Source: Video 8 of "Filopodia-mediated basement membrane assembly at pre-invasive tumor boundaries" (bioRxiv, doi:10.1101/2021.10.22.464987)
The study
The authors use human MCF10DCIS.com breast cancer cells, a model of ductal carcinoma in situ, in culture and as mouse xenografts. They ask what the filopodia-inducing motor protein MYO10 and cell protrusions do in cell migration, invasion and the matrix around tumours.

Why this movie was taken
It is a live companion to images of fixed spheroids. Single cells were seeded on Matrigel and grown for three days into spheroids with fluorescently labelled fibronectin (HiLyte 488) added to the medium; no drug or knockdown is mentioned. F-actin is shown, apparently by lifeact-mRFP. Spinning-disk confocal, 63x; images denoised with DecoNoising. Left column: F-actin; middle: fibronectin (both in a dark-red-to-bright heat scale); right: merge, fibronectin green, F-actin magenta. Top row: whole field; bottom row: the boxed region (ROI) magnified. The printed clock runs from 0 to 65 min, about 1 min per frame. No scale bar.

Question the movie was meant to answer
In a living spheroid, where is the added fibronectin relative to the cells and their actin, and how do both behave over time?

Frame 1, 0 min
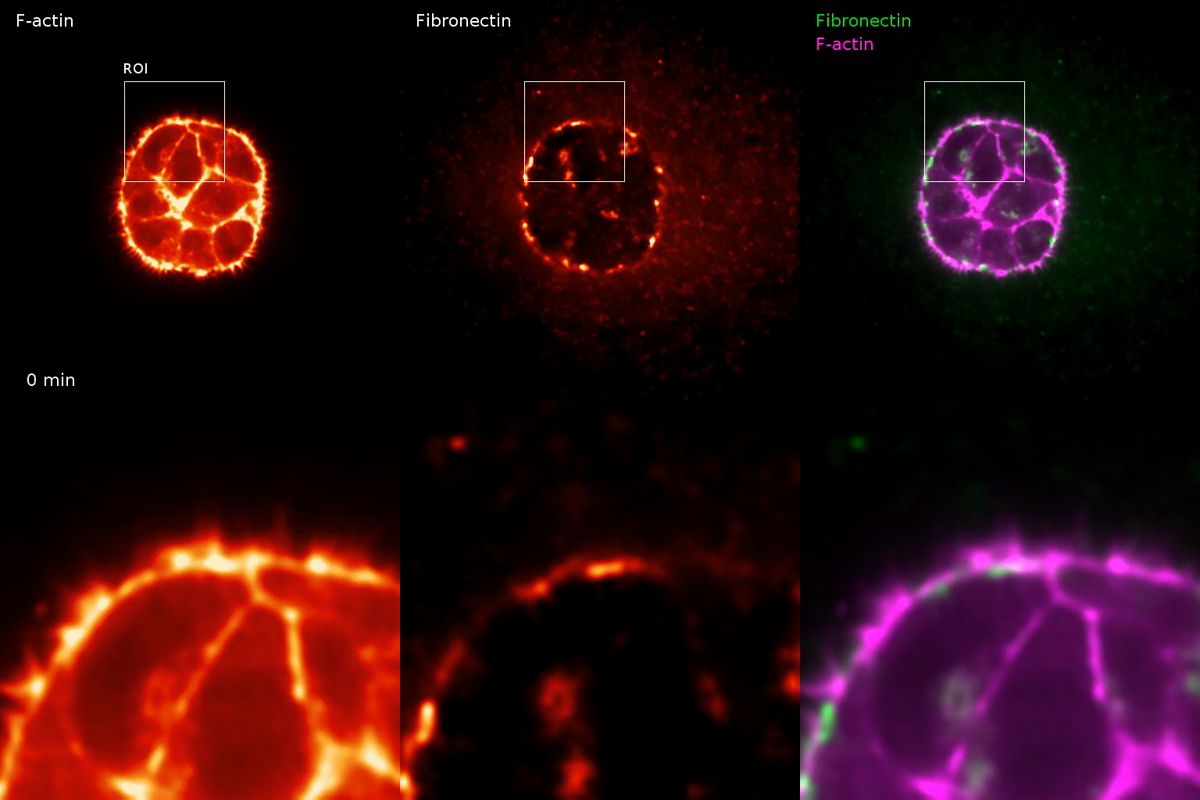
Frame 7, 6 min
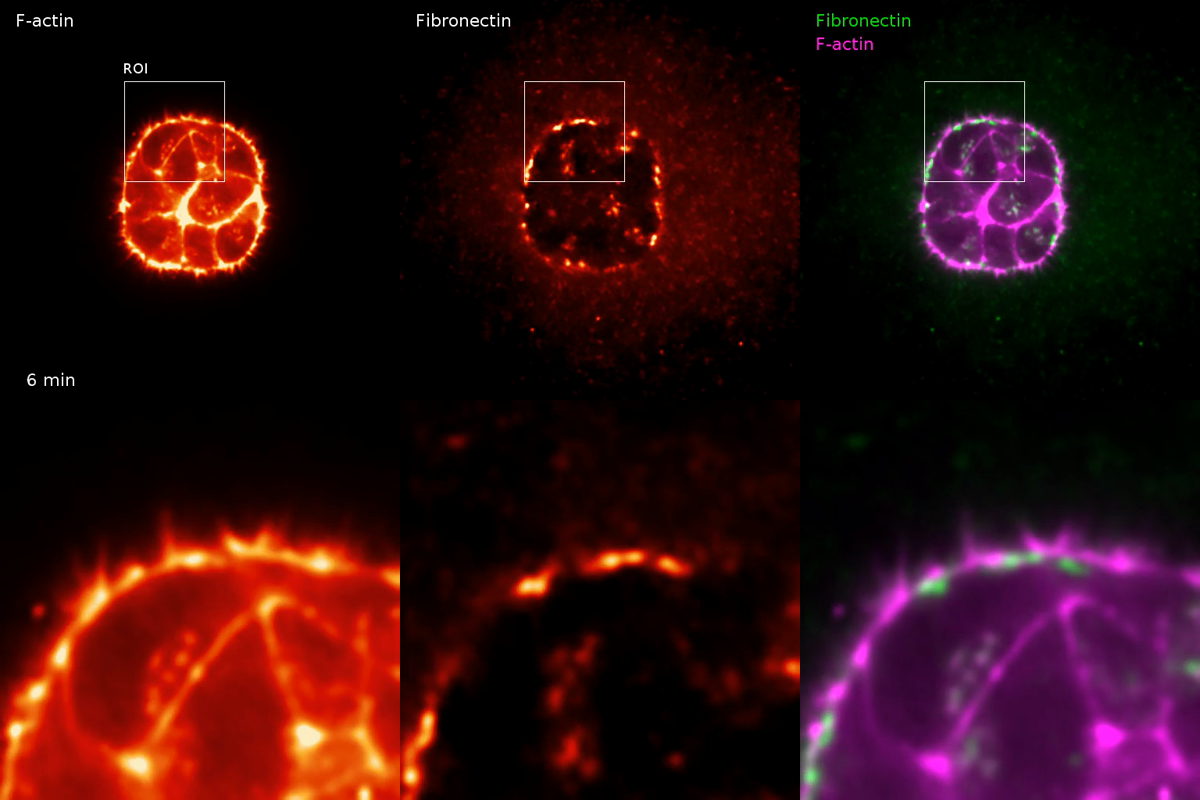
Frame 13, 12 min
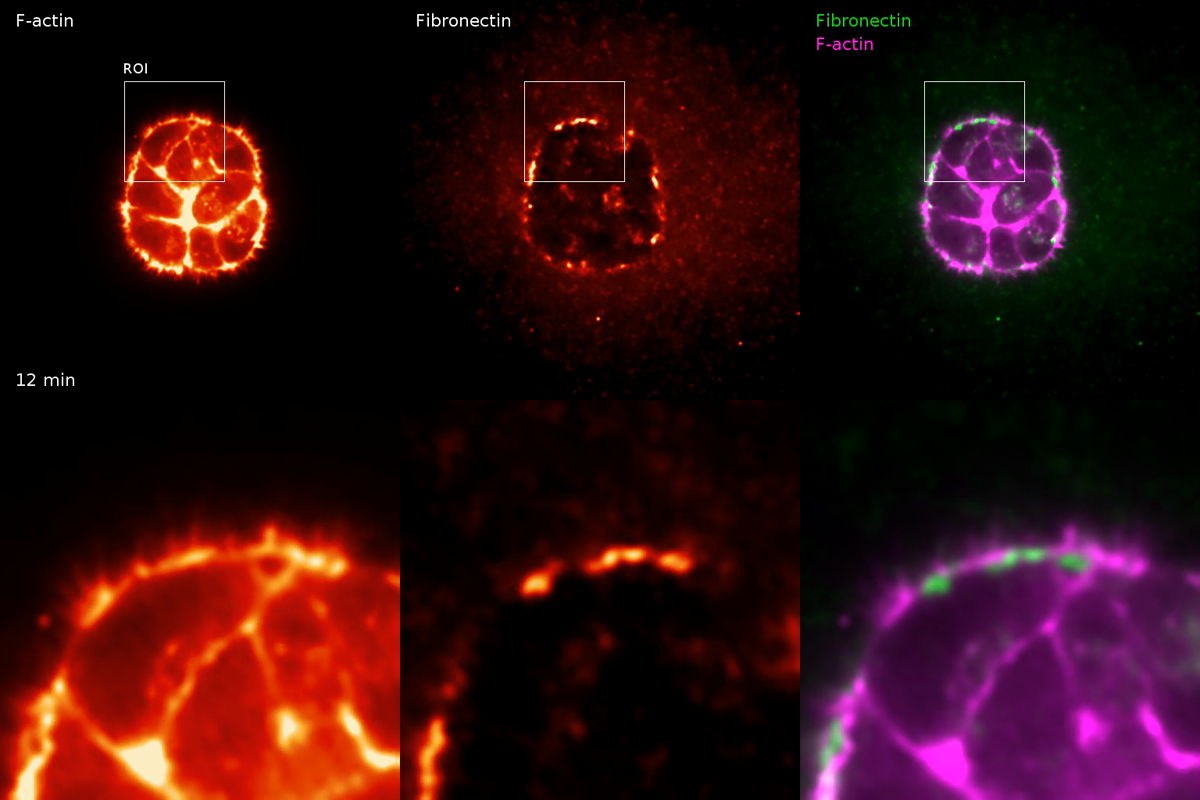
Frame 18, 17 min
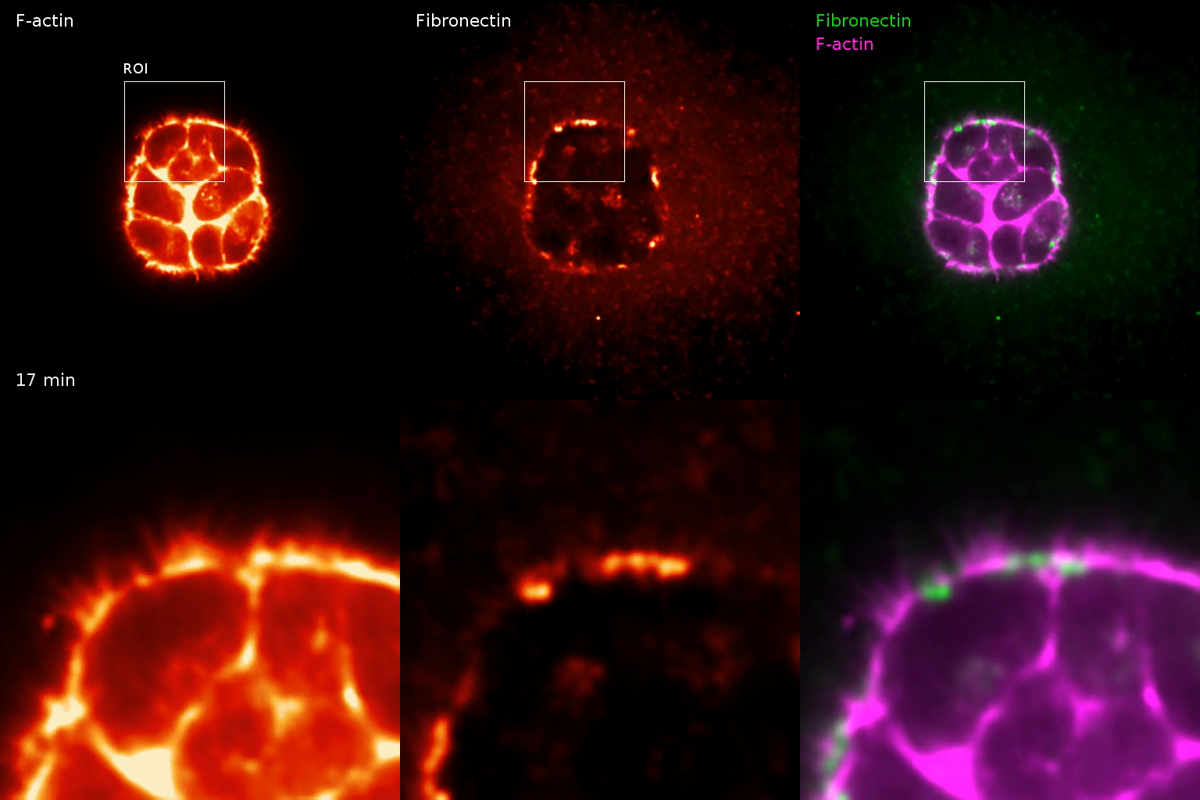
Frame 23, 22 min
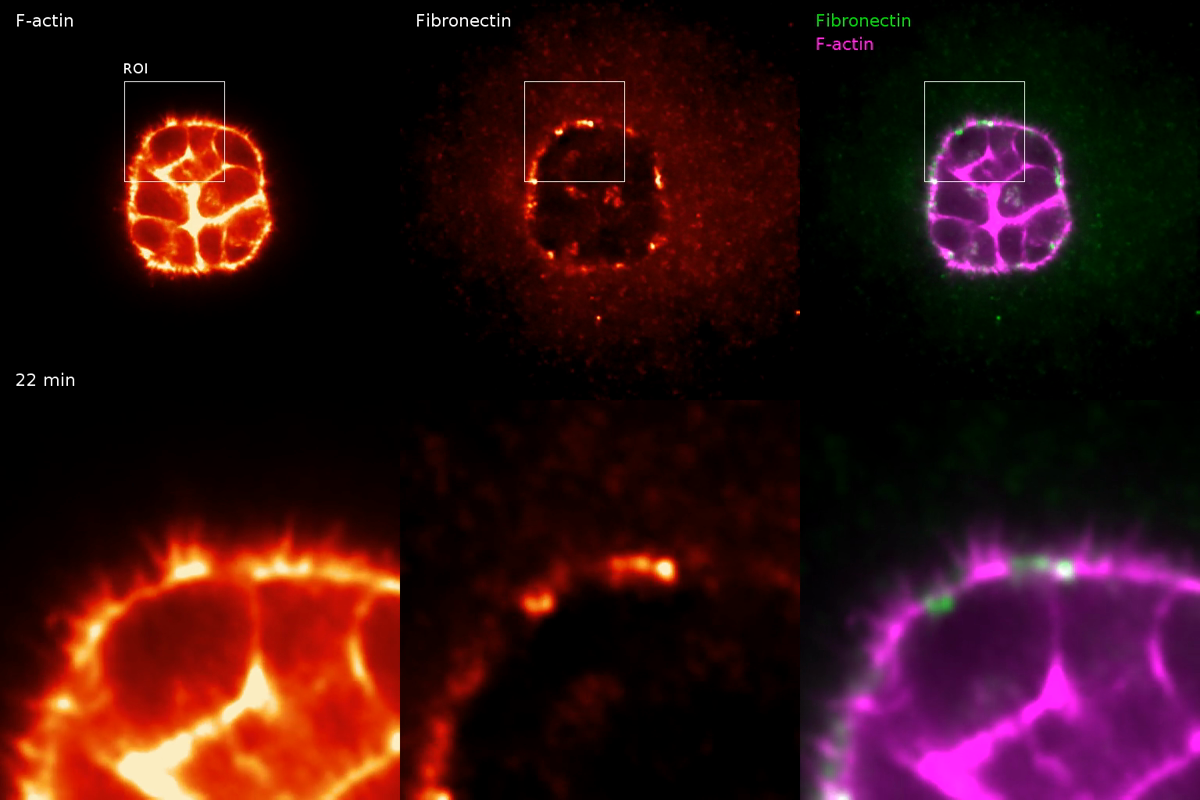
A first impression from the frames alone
The cell pattern inside is almost completely replaced while the spheroid outline and the upper fibronectin row persist. Seen: the borders and central junction at 0 min cannot be matched to the rounded profiles at 65 min, yet the section through the spheroid keeps nearly the same width and the upper fibronectin row stays in nearly the same place. Inference: a pure depth change large enough to replace the cells should usually also change the outline or lose a small surface patch, unless the section lies near the equator and the patch is tall in depth. Cells may therefore be moving, or turning about an axis lying in the image plane, inside a nearly stationary matrix shell. Known: other mammary spheroids rotate inside their basement membrane. Fading gel specks show that some depth change also occurs.

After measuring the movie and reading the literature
Cells partly change; the "fixed shell" proves little
In one spheroid filmed for an hour in a single optical slice, 3 to 5 of the 7 to 11 large cell outlines seen at the start can be followed to the end, and because stepping through one of two fixed, unmoving spheroids gives the same contrast between changing cells and a lasting rim, the movie cannot show that cells turn inside a stationary matrix shell.

The test that would settle this - a z-stack over time or beads for this spheroid - does not exist, so the cause cannot be shown. What can be checked is the contrast the first reader described (cells replaced, outline and a fibronectin row kept) and the argument built on it.

The contrast is partly there. Interior correlation falls from 0.98 at one frame to 0.18 at thirty and zero by forty-five, while section area varies by about 5%. But the cells are not untraceable: followed minute by minute, 5 of 11, 5 of 9, 4 of 9 or 3 of 7 starting profiles reach the last frame, depending on segmentation threshold. Three are robust and move 23-33 px in a spheroid about 155 px wide. Others shrink away and new ones open. The shell changes too: the upper row keeps its place within about eight degrees but loses most of its signal by the end, and rim correlation drops to 0.24 at sixty frames.

The argument was that depth change should alter the outline or lose the patch. Video 9 holds two fixed spheroids in which only depth changes. In the DMSO one the cell pattern is fully replaced (-0.04 at 20 slices) while rim fibronectin holds 0.55 and outline overlap 0.95. In the saracatinib one the outline holds but rim fibronectin is lost. At similar interior change the live rim (0.47) lies between them (0.78, 0.12). So the contrast can arise without motion, but the control does not prove that it did.

The gel also changes: its fine pattern fades, and specks stay in view for a median of 15 frames with little lateral drift. I infer some depth drift, of unmeasured size. Against uniform drift, gel pattern is lost more near the spheroid than far away, and the interior slows after about frame 35 without a clear matching change in the gel; both suggest that cells also move, or deform the gel. In-plane rotation is about ten degrees at most. The search for an in-plane axis gave weak, inconsistent answers and had no positive control, so out-of-plane turning is unsupported, not excluded.

The source paper says that around half of these spheroids rotate and shows cells wandering in a non-rotating one (Fig 6A); it uses Video 8 only to show the fibronectin layer in living spheroids. My reading for this one spheroid: depth change with ordinary rearrangement (55%), depth change alone (23%), turning past a fixed shell (12%), rearrangement with gel deformation (8%).

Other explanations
(a) Depth drift alone: ~23%. For: checks. Against: stronger gel loss near the spheroid and interior slowing without gel slowing; Video 7 spheroids do change without it being shown to be drift.
(b) Turning about an axis in the image plane inside a stationary shell: ~12%. For: about half of such spheroids rotate; junctions shift further than some patches (junction 103 -> 78 then 90 deg; 299 -> 291 -> 315 deg; upper patch 254-264 deg); outer gel keeps some pattern. It needs a line of unchanged cells with change growing away from it; that test gave weak, inconsistent axes (160, 120, 50 deg; r 0.36, 0.31, 0.30), without a positive control. A static stack also shows junctions sliding in angle past patches. Not excluded.
(c) Cell rearrangement with gel deformation and no depth change: ~8%. For: gel loss greatest near cells. Against: specks drift little laterally.
(d) Sustained rotation in the image plane: ~1%; core flow about 10 deg or less; the rotating spheroid of Video 7 is detected by image rotation (0.39 -> 0.63, median 30 deg at lag 20).
(e) Splicing or saturation: ~1%.

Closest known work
Nearest opened: source preprint 10.1101/2021.10.22.464987 - same cells and gel, rotating and non-rotating spheroids; differs in having no cell-versus-fibronectin tracking. What is left as new: only that untested comparison.
PMC6514079 (opened at passages): chick gut organoids mostly rotate in Matrigel; no labelled matrix shell.
PMC4686989 (opened at passages): model of coherent rotation under confinement; cites Tanner 2012 and Wang 2013 for mammary acini.
PMC3538193: tried as a guess for Wang 2013; not in the open collection, not read; known only through citations.
PMC5507772 (abstract only): Drosophila follicle cells migrate collectively over their basement membrane.
PMC11629887 (abstract only): hair follicle progenitors are displaced with expanding basement membrane, not migrating on a stationary one.

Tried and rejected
Lateral registration of gel specks: best shifts mostly 0-1 px, 3 px once; does not explain the change. Time-aligned speck profiles were dominated by a one-frame noise peak and gave no drift rate; the lateral-shift test there was also noise-limited. In-plane axis search: weak and inconsistent, no positive control. Saracatinib stack as second static control: rim fibronectin does not persist, against generalising from the DMSO stack. First segmentation had many spurious rim objects; repeated with a size cut and four thresholds. A claim that the gel changes equally near and far was dropped: it is lost more strongly near the spheroid.

